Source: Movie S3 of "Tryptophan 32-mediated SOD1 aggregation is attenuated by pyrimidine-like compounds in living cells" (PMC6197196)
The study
The authors ask what the single tryptophan of human SOD1 (W32) does in aggregation of ALS-linked SOD1 mutants, using purified protein and cultured cells, and test small molecules reported to bind at or near W32.

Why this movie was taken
It is part of the small-molecule tests. Living HEK293FT cells (human line) were co-transfected with a GFP-tagged mutant SOD1 reporter (G85R-W32-GFP) and an untagged G85R-W32 inducer of aggregation. The grey signal is GFP, showing where the reporter protein is, whether diffuse in the cell or gathered in inclusions. Four panels, left to right: vehicle, 50 µM uridine (a non-fluorinated pyrimidine; the supplement's legend says uracil, the frame label and main text say uridine), 0.5 µM 5-Fluorouridine (5-FUrd), 5 µM 5-Fluorouracil (5-FU). Compounds were added 6 h after transfection; imaging began about 20–24 h after transfection. Widefield, 10× objective, one image every 30 min; printed clock 00:00 to 39:30 h. No scale bar in the frames.

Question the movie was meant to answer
Does the distribution of the SOD1 reporter over time differ between the treatments, and if so how?

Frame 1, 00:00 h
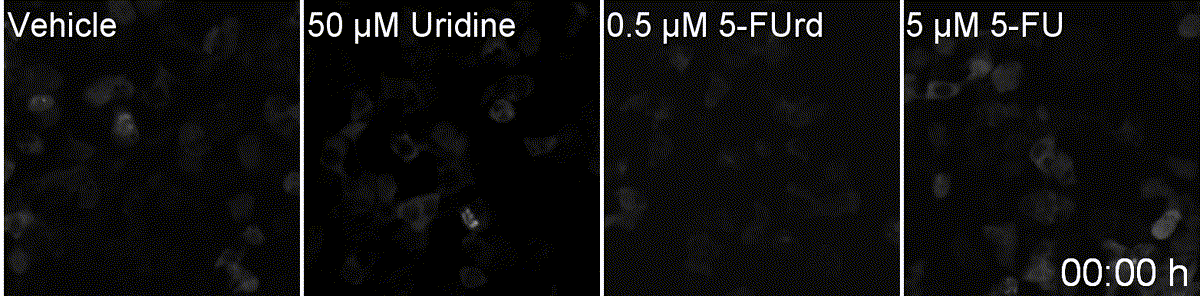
These HEK293FT cells are making two copies of a misfolding-prone enzyme from transfected plasmids: untagged G85R SOD1, which drives aggregation, and a GFP-tagged version that reports where the mutant protein goes. Wild-type SOD1 is a very stable, metal-loaded homodimer. In other work, G85R impairs metal binding and dimer stability, leaving immature protein that chaperones and the proteasome must hold soluble or clear. When synthesis outruns that capacity, the mutant can assemble into inclusions and draw the reporter in. W32 is solvent-exposed (PMC11087967), so a pyrimidine docking near it might block contacts between misfolded molecules. But fluoropyrimidines are also metabolised into nucleotides that disturb RNA processing (PMC1971286) and thymidylate synthesis, so they could act by lowering expression or stopping division.

At clock zero, roughly a day after transfection and already 14–18 h into treatment, most reporter is still soluble: GFP fills cells dimly and smoothly, with cell-to-cell differences probably reflecting plasmid dose. Some 5-FU cells have a darker centre, probably a nucleus holding less reporter. Concentration into bright spots is rare but not confined to untreated cells: two vehicle cells show it, one uridine cell shows it most clearly, and a 5-FU cell at the lower edge already holds several puncta, with another small spot beside the clock. These may be early inclusions or rounded cells. The 5-FUrd cells are faintest, so less accumulated reporter must be considered alongside any direct effect on aggregation, although each panel has its own black level.

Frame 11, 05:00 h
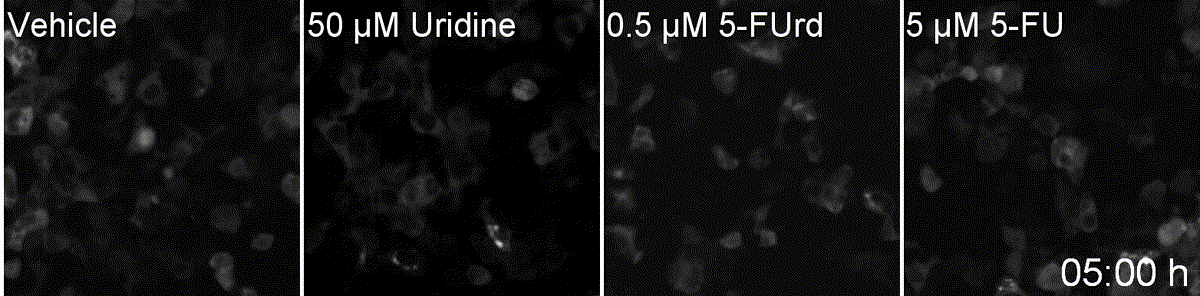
Reporter is still building up faster than the cells clear it, most strikingly under 5-FUrd, where nearly invisible cells become distinct over five hours. Expression there was therefore low or late rather than blocked, though a lag from altered RNA metabolism remains possible. The protein stays mostly diffuse, and several cells show a dimmer, probably nuclear, centre.

Local concentration starts one cell at a time, and in every condition. The uridine cell keeps its bright spots throughout as it moves and elongates, which favours inclusions over simple rounding, and a neighbour lines its edge with puncta by 04:30. Two dim vehicle cells near the centre gain small foci at about 04:00 and keep them, probably the first vehicle onsets. Under 5-FUrd, spots appear in a right-edge cell from about 03:30, and a small left-edge cell compacts into one bright spot over the same hours, an inclusion or simple rounding. The lower-edge 5-FU cell keeps its puncta, and a compact spot beside the clock brightens. So neither drug abolishes foci at this stage.

The two vehicle cells I flagged at the start now look less convincing: one loses its spot by 02:30, while the other goes from patchy to a compact, hazy-edged glow, probably rounding out of focus, although inclusion compaction or early death could look similar.

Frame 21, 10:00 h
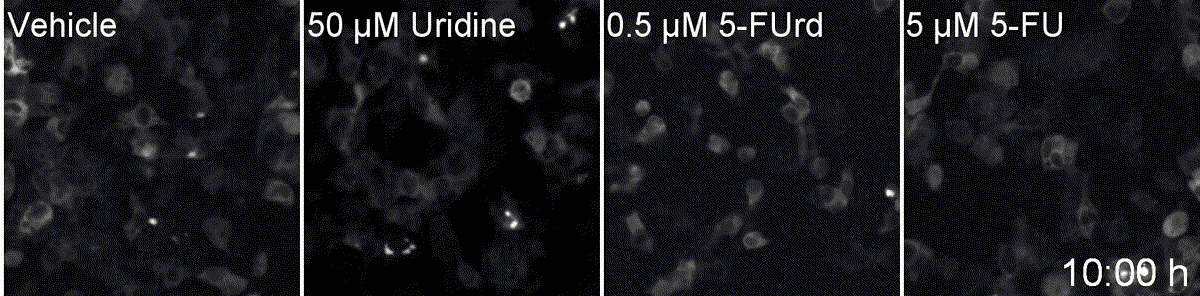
Aggregation is now spreading to more cells without fluoropyrimidine, while most cells in every condition still hold the mutant soluble. With uridine, the two inclusion-bearing cells keep their foci, and the neighbour's scattered puncta become brighter, chunkier deposits. New foci appear near the upper edge from about 07:30, and another by 09:30. In vehicle, one of the first small foci sharpens into a bright deposit by 09:00, a third cell gains one at about 05:30, and a fourth by 10:00. This fits slow, chance nucleation in individual cells followed by faster recruitment of soluble reporter, though foci drawn together by transport would look similar.

The right-edge 5-FUrd cell condenses its signal into one intense spot by 06:30, so an inclusion can still mature there; the left-edge spot stays bright but merges into a broader cell body. Other 5-FUrd cells mostly gain diffuse cytoplasmic reporter around dim nuclei, which weakens low expression as the whole explanation. Under 5-FU, a bright cell stays smooth throughout, so high reporter content alone does not trigger aggregation on this timescale. The drug does have inclusion-bearing cells, though: a compact deposit grows behind the clock digits, and the lower-edge cell keeps its puncta until it slips out of the field at about 08:30. The difference is suggestive, but rests on few cells.

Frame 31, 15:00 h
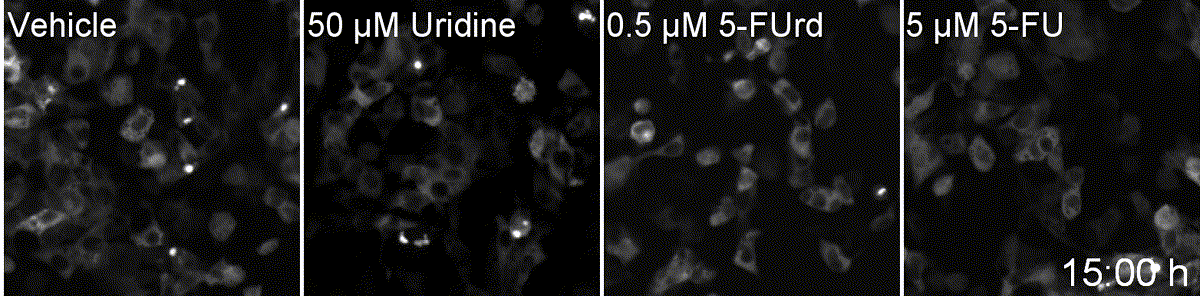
Aggregation continues to seed one cell at a time in vehicle, and one onset can now be followed. A dim vehicle cell near the left edge brightens locally at about 12:30, holds a sharp focus by 13:30 and keeps it, with a second deposit beside it from about 14:00. Another focus appears at the right edge around 11:30. Hours of soluble protein followed by condensation within about an hour fits nucleation and rapid recruitment. The hazy vehicle cell stays patchy and attached to a moving cell body, which argues against early death.

With uridine, the inclusion-bearing cells retain their deposits. Several spots draw together into fewer, larger ones, probably by coalescence or transport.

Most 5-FUrd cells stay diffuse, but one rounded cell brightens with an internal spot from about 12:30, and another near the upper edge does too; rounding could contribute. The right-edge inclusion persists, while the left-edge spot loosens into a broad patch by 12:30. 5-FU cells remain mostly smooth, including the bright one, but an intense compact deposit persists behind the clock digits. The drug difference is widening, but its mechanism remains unresolved.

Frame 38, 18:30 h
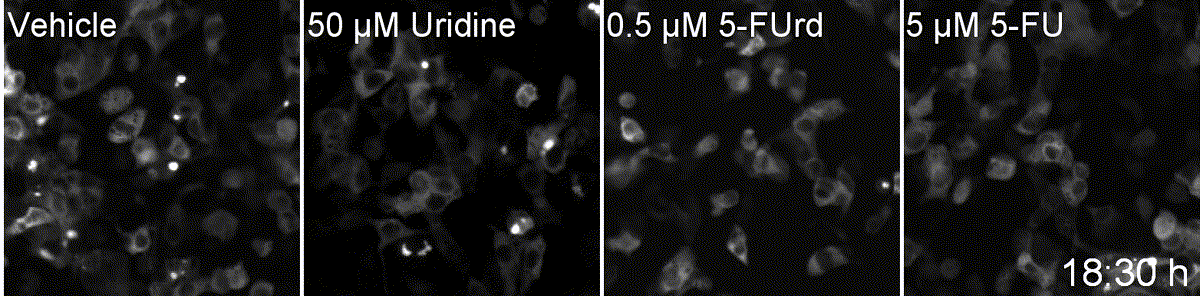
Mutant SOD1 is nucleating in a burst of neighbouring vehicle cells, and one onset suggests where the inclusion gets its material. A dim, diffuse cell near the left edge develops a patch at about 16:00, holds a sharp focus by 17:00, then keeps brightening while the haze around it fades. That fits recruitment of soluble reporter, although cell movement or contraction could contribute. Below it, a rod-like focus appears from small specks at 16:30 to 17:30, another cell gains a bright deposit between 15:30 and 16:30, and a third draws a patch into an elongated deposit by about 17:30.

In the upper neighbour, the older deposit fades by about 16:30, leaving smooth perinuclear signal, while the second compacts beside it, so they may have merged or belonged to adjacent cells.

With uridine, a cell toward the right edge shows two bright spots from about 16:30 that give one strong focus by 18:30, while older inclusions persist.

The rounded 5-FUrd cell flattens into a wedge without a clear compact spot, favouring rounding over a stable inclusion; the right-edge inclusion remains. 5-FU cells stay bright and mostly smooth outside the deposit behind the clock, so retained soluble reporter still distinguishes them from vehicle.

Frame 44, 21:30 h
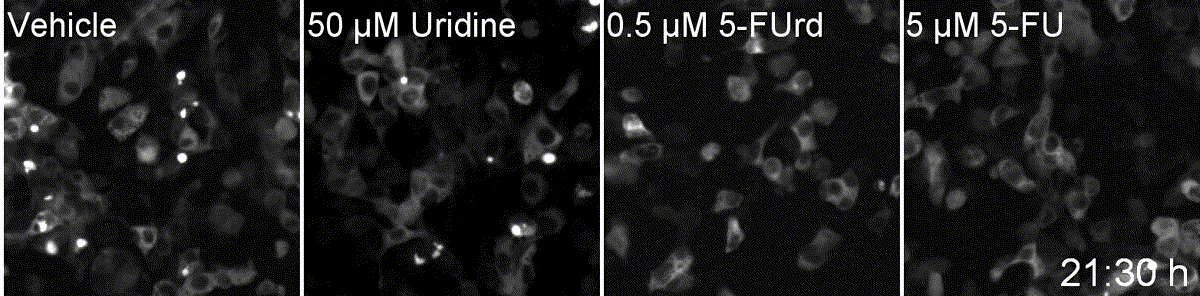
A strongly expressing vehicle cell now converts, concentrating part of its own soluble mutant pool into an inclusion. This cell, near the lower left, keeps diffuse reporter around dark, vacuole-like spaces until about 19:30. Signal thickens on one side at 20:00, splits into bright clumps by 20:30 to 21:00, and is a dense deposit at 21:30. The bright clumped area about triples between 19:30 and 21:00, which fits rapid recruitment after a long soluble phase, probably with some transport. Yet the rest of its cytoplasm hardly dims over these two hours, so depletion is at most partial, or synthesis keeps replacing what is taken. A nearby small focus hardly grows, perhaps because little soluble protein is left to feed it.

Uridine-treated cells keep their large inclusions, and a small focus beside one of them persists.

Under 5-FUrd, a left-edge cell develops a bright patch from about 20:00, still too broad to call an inclusion. The right-edge inclusion fades steadily from about 19:00 while still inside the field, through slow clearance or a shift out of focus. 5-FU cells mostly stay smooth, apart from the deposit behind the clock and a small focus that shows at the right edge from about 20:30. Fluoropyrimidine-treated cells thus still mostly retain soluble reporter, whatever the mechanism.

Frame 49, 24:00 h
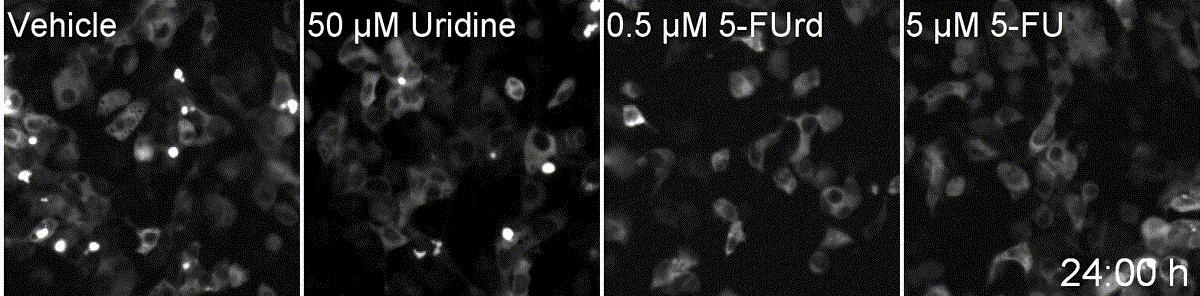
Inclusions that have formed now mostly persist and compact, while the fluoropyrimidines look more like a brake on aggregation than a block. The converted vehicle cell near the lower left keeps its dense deposit as its outline shrinks to about half by 24:00, but the cytoplasm left around it stays bright, so much soluble reporter survives conversion. At the right edge, a large deposit moves into view from about 21:30 beside a smaller one in the same or an overlapping cell; its apparent growth is mostly entry from outside the field. The vacuolated vehicle cell near the centre stays diffuse, so nucleation still depends on the individual cell. With uridine, one two-lobed deposit becomes a single compact mass by 23:30, probably by coalescence, though rotation could look similar.

Under 5-FUrd, the left-edge cell narrows to a wedge and its patch tightens, suggesting an emerging inclusion or simply contraction. Under 5-FU, the small focus in a lower-right cell moves fully into view by about 22:30 and remains. A cell above it loses its perinuclear crescent as it spreads, then brightens along its lower rim, so that signal probably follows cell shape. The intense compact deposit behind the clock persists, probably an inclusion.

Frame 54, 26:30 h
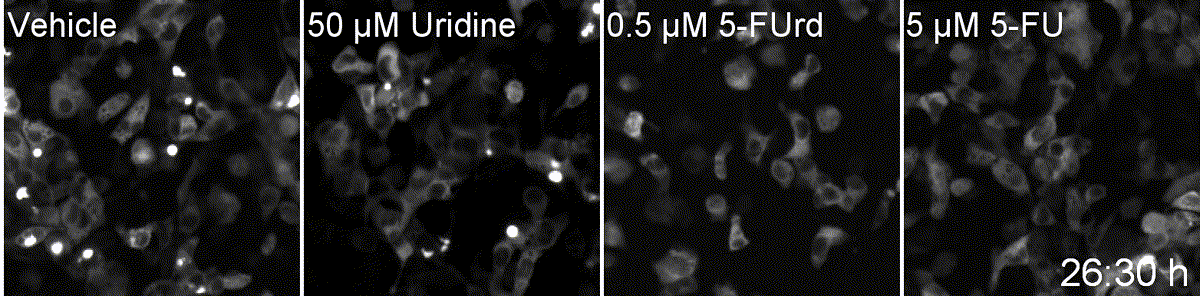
Soluble mutant SOD1 can still collapse into inclusions at this late stage, now clearly under uridine. A strongly expressing cell toward the right edge keeps a cytoplasmic ring around its dim nucleus until about 25:30, when the side facing the older inclusion becomes a bright crescent; by 26:00 the crescent is a dense deposit, and by 26:30 it is a compact spot against the older inclusion and the ring is gone. That abrupt loss of soluble signal fits rapid recruitment, though cell contraction may contribute. A diffuse body beside it persists. Another small focus appears in the upper uridine cluster by 26:30.

In vehicle, the large deposits stay compact, while a small rod-shaped focus fades steadily, perhaps by clearance or disassembly, or by drifting out of focus. A ring-shaped cell near the lower centre brightens beside its nucleus from about 26:00, a possible onset. The vacuolated cell remains without an inclusion.

The left-edge 5-FUrd cell rounds and its bright patch loosens, so contraction now explains it better than an emerging inclusion. Most 5-FUrd and 5-FU cells change shape with their reporter still diffuse.

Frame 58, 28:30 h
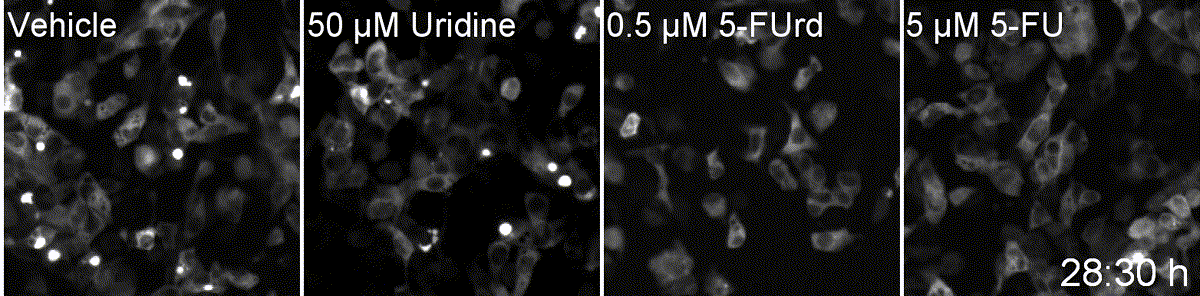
Existing inclusions are now being moved and gathered while fresh onsets begin in both vehicle and uridine. In the upper uridine cluster, a compact focus shifts between 26:30 and 28:00 h until it overlaps a neighbouring wedge-shaped cell, whose facing edge is already brightening at 27:00. By 28:30 that cell holds a broad bright mass, while the haze where the focus had been has faded. Cells sliding over one another or contracting could explain this; transfer between cells cannot be shown at this resolution. Nearby fragments converge into one brighter deposit, fitting coalescence. Below them, a dim cell gains several tiny puncta around its periphery from about 27:30, probably many small assemblies nucleating before any single one dominates.

In vehicle, a new focus emerges at 28:00 between two diffuse cells near the upper left, where nothing stood out at 27:30, and is brighter at 28:30; a dim cell there may own it. Large deposits persist, and the ring-shaped cell stays bright on one side without compacting, so its onset remains unproven. 5-FUrd and 5-FU cells stretch and change neighbours with reporter mostly diffuse; the left-edge 5-FUrd cell still has no stable compact inclusion.

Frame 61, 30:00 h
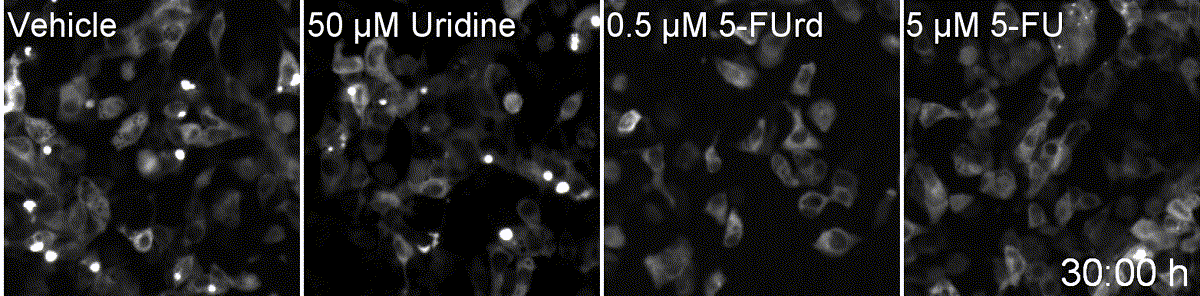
Small assemblies are coarsening into larger inclusions with uridine, a vehicle onset keeps growing, and a 5-FU cell now starts to aggregate. In the upper uridine cluster, the wedge-shaped cell's broad bright mass tightens into a compact focus by 29:30 h and leaves dimmer cytoplasm beside it. That favours a real inclusion over cell contraction alone, although the earlier focus that moved over this cell may be part of it. Just below, the cell with peripheral puncta now has fewer, brighter ones by 29:30 to 30:00, fitting merging or growth of some assemblies at the expense of others.

Under 5-FU, a large, diffuse cell near the upper edge gains a few faint specks at 29:30, and several scattered puncta are distinct by 30:00. Nucleation is therefore still possible with the drug, and this late start supports a brake rather than a block.

In vehicle, the new upper-left focus brightens steadily from 28:30 to 30:00 as a single round spot, so this onset is holding; older deposits persist, and the ring-shaped cell still has not compacted its signal. Most 5-FUrd cells stay diffuse; the right-edge focus is still in the field but has become dim and blurred, through clearance or loss of focus.

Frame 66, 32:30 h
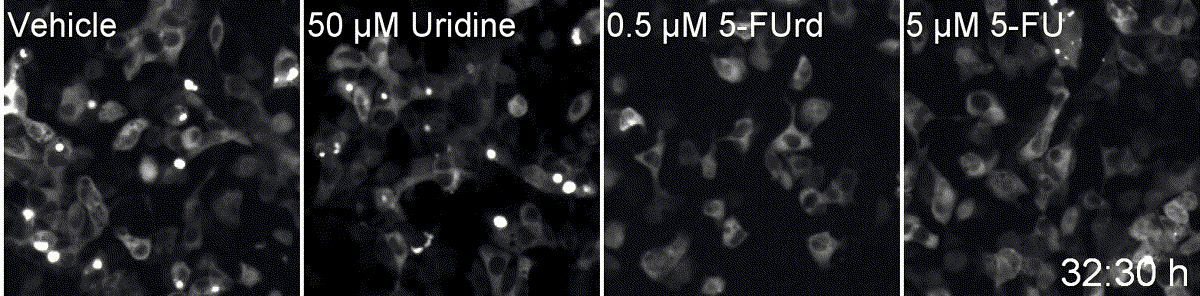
Late nucleation under 5-FU is now leading to growth. The scattered puncta in the large upper-edge cell become brighter and coarser through 31:30; those nearest the upper edge draw into one large deposit by 32:00 to 32:30 h, while a second spot brightens toward the cell's other end. The cytoplasm around them stays visibly diffuse and does not dim. Several assemblies are probably sharing one soluble pool, as in the uridine cell with peripheral puncta, whose deposits stay few and bright. This again favours delayed aggregation over a block, although it is one cell.

Under 5-FUrd, the left-edge cell concentrates reporter into a bright cap from about 31:30. Its earlier patch loosened, so this could be contraction again or a real onset; persistence will decide. Most neighbours remain diffuse.

In vehicle, the young upper-left focus goes on brightening until it matches its neighbours by 32:30, a maturation of about four hours, while older inclusions barely change in size; saturation would hide added protein. Faint cytoplasm still surrounds some, so depletion may be incomplete or balanced by new synthesis, unless neighbours overlap. The ring-shaped cell changes shape but keeps an open perinuclear ring, which weakens my suggestion that it was starting to aggregate.

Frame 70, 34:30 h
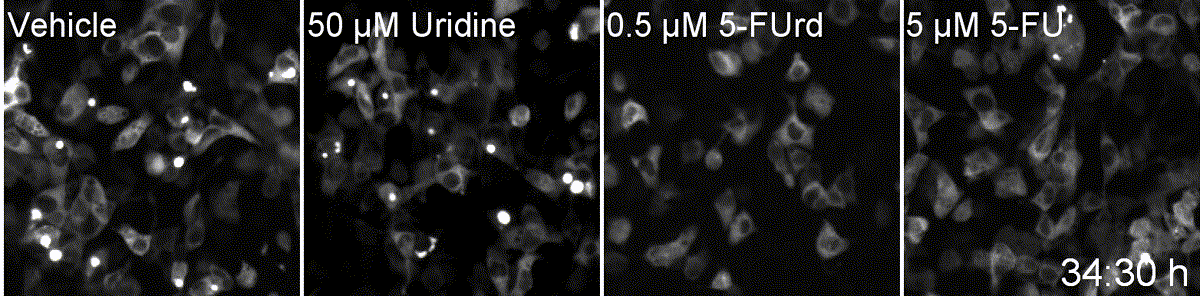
Competing assemblies in one cell resolve into a few winners, not one. In the large upper-edge 5-FU cell, the scattered puncta give way by 34:30 h to three coarse deposits, two close together at the upper end and one toward the lower end, with only faint specks between them. This fits merging or growth at the expense of smaller assemblies within each region. Its diffuse cytoplasm is as bright as before, so growth has not visibly drained the soluble pool.

With uridine, a new inclusion forms: one end of an elongated cell near the lower centre shows a small focus at 32:30 h, emerging from diffuse, speckled signal, and it brightens sharply by 33:00 h and is a large compact deposit by 34:00 to 34:30 h. Toward the right edge, the two large inclusions shift together and separate from an oval body of soluble signal beside them. That body is probably a neighbour, so its haze should not be read as incomplete depletion in the inclusion-bearing cell.

The left-edge 5-FUrd cell's cap disperses into a perinuclear ring, which favours shape change or reversible crowding over stable aggregation. Other 5-FUrd cells stay diffuse, and vehicle inclusions persist.

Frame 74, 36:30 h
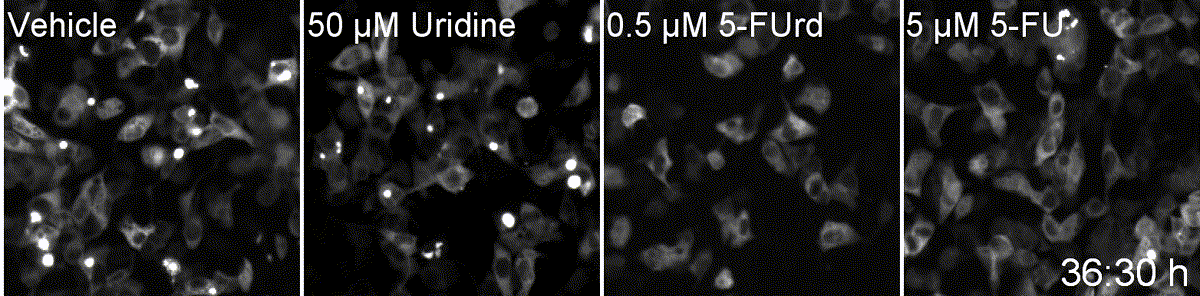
Mutant SOD1 is still assembling without fluoropyrimidine, but the most dramatic change, in a vehicle cell at the lower edge, is better read as an inclusion-bearing cell collapsing. At 34:30 h it holds diffuse reporter beside an existing inclusion. By 35:00 h its outline turns lobed, and by 36:00 to 36:30 h it is a small, clumped, very bright body. Its total signal stays nearly constant while its area falls by about a third from 32:30 h, so the same reporter is packed into less space. Rounding or death with blebbing fits this at least as well as recruitment of soluble protein. Near the upper edge, a vehicle patch at 35:00 h narrows to a slender bright deposit by 36:00 to 36:30 h, a more likely onset.

With uridine, a cell in the upper cluster shows a reporter ring around a dim nucleus at 35:30 h. One edge brightens at 36:00 h and becomes a small, sharp spot by 36:30 h, a probable onset whose persistence must be checked. The newly formed inclusion near the lower centre persists, supporting stable assembly.

The upper-edge 5-FU cell keeps its three deposits and its diffuse cytoplasm. 5-FUrd cells reshape but gain no clear inclusion; the left-edge cell's ring fills in unevenly, again favouring shape change.

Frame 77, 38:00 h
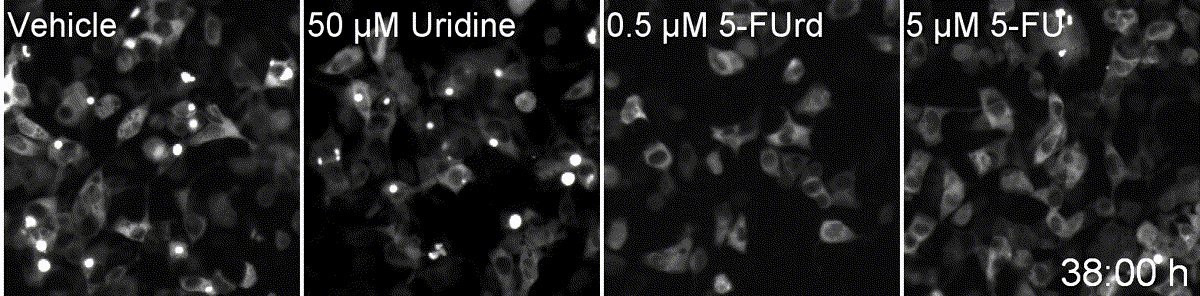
Mutant SOD1 inclusions formed without fluoropyrimidine are holding, and new ones still appear. Near the upper edge of the vehicle field, a patch beside one cell's nucleus brightens at about 37:00 h and is a compact spot by 37:30 to 38:00 h, and the slender deposit above it thickens and brightens. The collapsing vehicle cell near the lower edge becomes a smooth, rounded body by 38:00 h, with its inclusion at the centre of an even halo. Its total signal has not risen, which again points to a rounded, perhaps dying, cell more than to fresh assembly.

With uridine, small foci in the upper cluster persist; the spot that formed on the edge of a ring-shaped cell at 36:30 h is brighter by 37:00 h and still present at 38:00 h, which supports a real onset. In a ring-shaped cell near the centre, a faint speck at the rim sharpens into a bright punctum from 37:00 h.

A spindly 5-FUrd cell rounds into an even perinuclear ring by 38:00 h without a focus, showing that its reporter stays soluble as the cell changes shape. The 5-FU inclusion just above the clock moves slightly but stays compact, and the upper-edge cell keeps its deposits, while neighbouring cells remain mostly diffuse.

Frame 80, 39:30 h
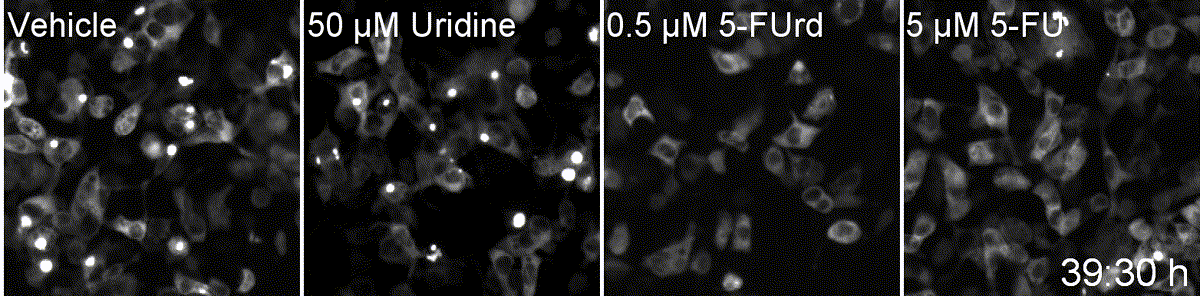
At the last time point, inclusions that formed without fluoropyrimidine are holding. The upper-edge vehicle cell keeps its new spot, and the slender deposit above it, compact and bright through 39:30 h, confirming both onsets. With uridine, the irregular lower deposit tightens, while the central cell's punctum stays tiny.

Both drug conditions mostly retain soluble reporter: 5-FU cells stretch and round with diffuse cytoplasm around dim nuclei, although established 5-FU inclusions persist. One upper 5-FUrd cell, whose apex has been bright on and off, concentrates reporter into a tight cap by 39:00 h; its neighbour gains a few small puncta at 39:00 to 39:30 h, and a lower rounded cell holds a brightening patch. The movie ends before persistence can separate nucleation from contraction.

Uridine, even at 50 µM, looks like vehicle, so a pyrimidine nucleoside alone does not suffice. In other work 50 µM uridine also failed where 5-FUrd reduced SOD1 aggregation (PMC11087967). NMR found no uridine binding to a monomeric SOD1 but weak 5-FUrd binding, without the change at W32 expected for its uracil analogues (PMC7909654). Fluorination appears to matter here, but direct action near W32 is unproven. With 5-FUrd effective at 0.5 µM, altered RNA metabolism, expression or proteostasis remains plausible. The 5-FUrd field holds fewer labelled cells, but those cells are about as bright as vehicle ones.

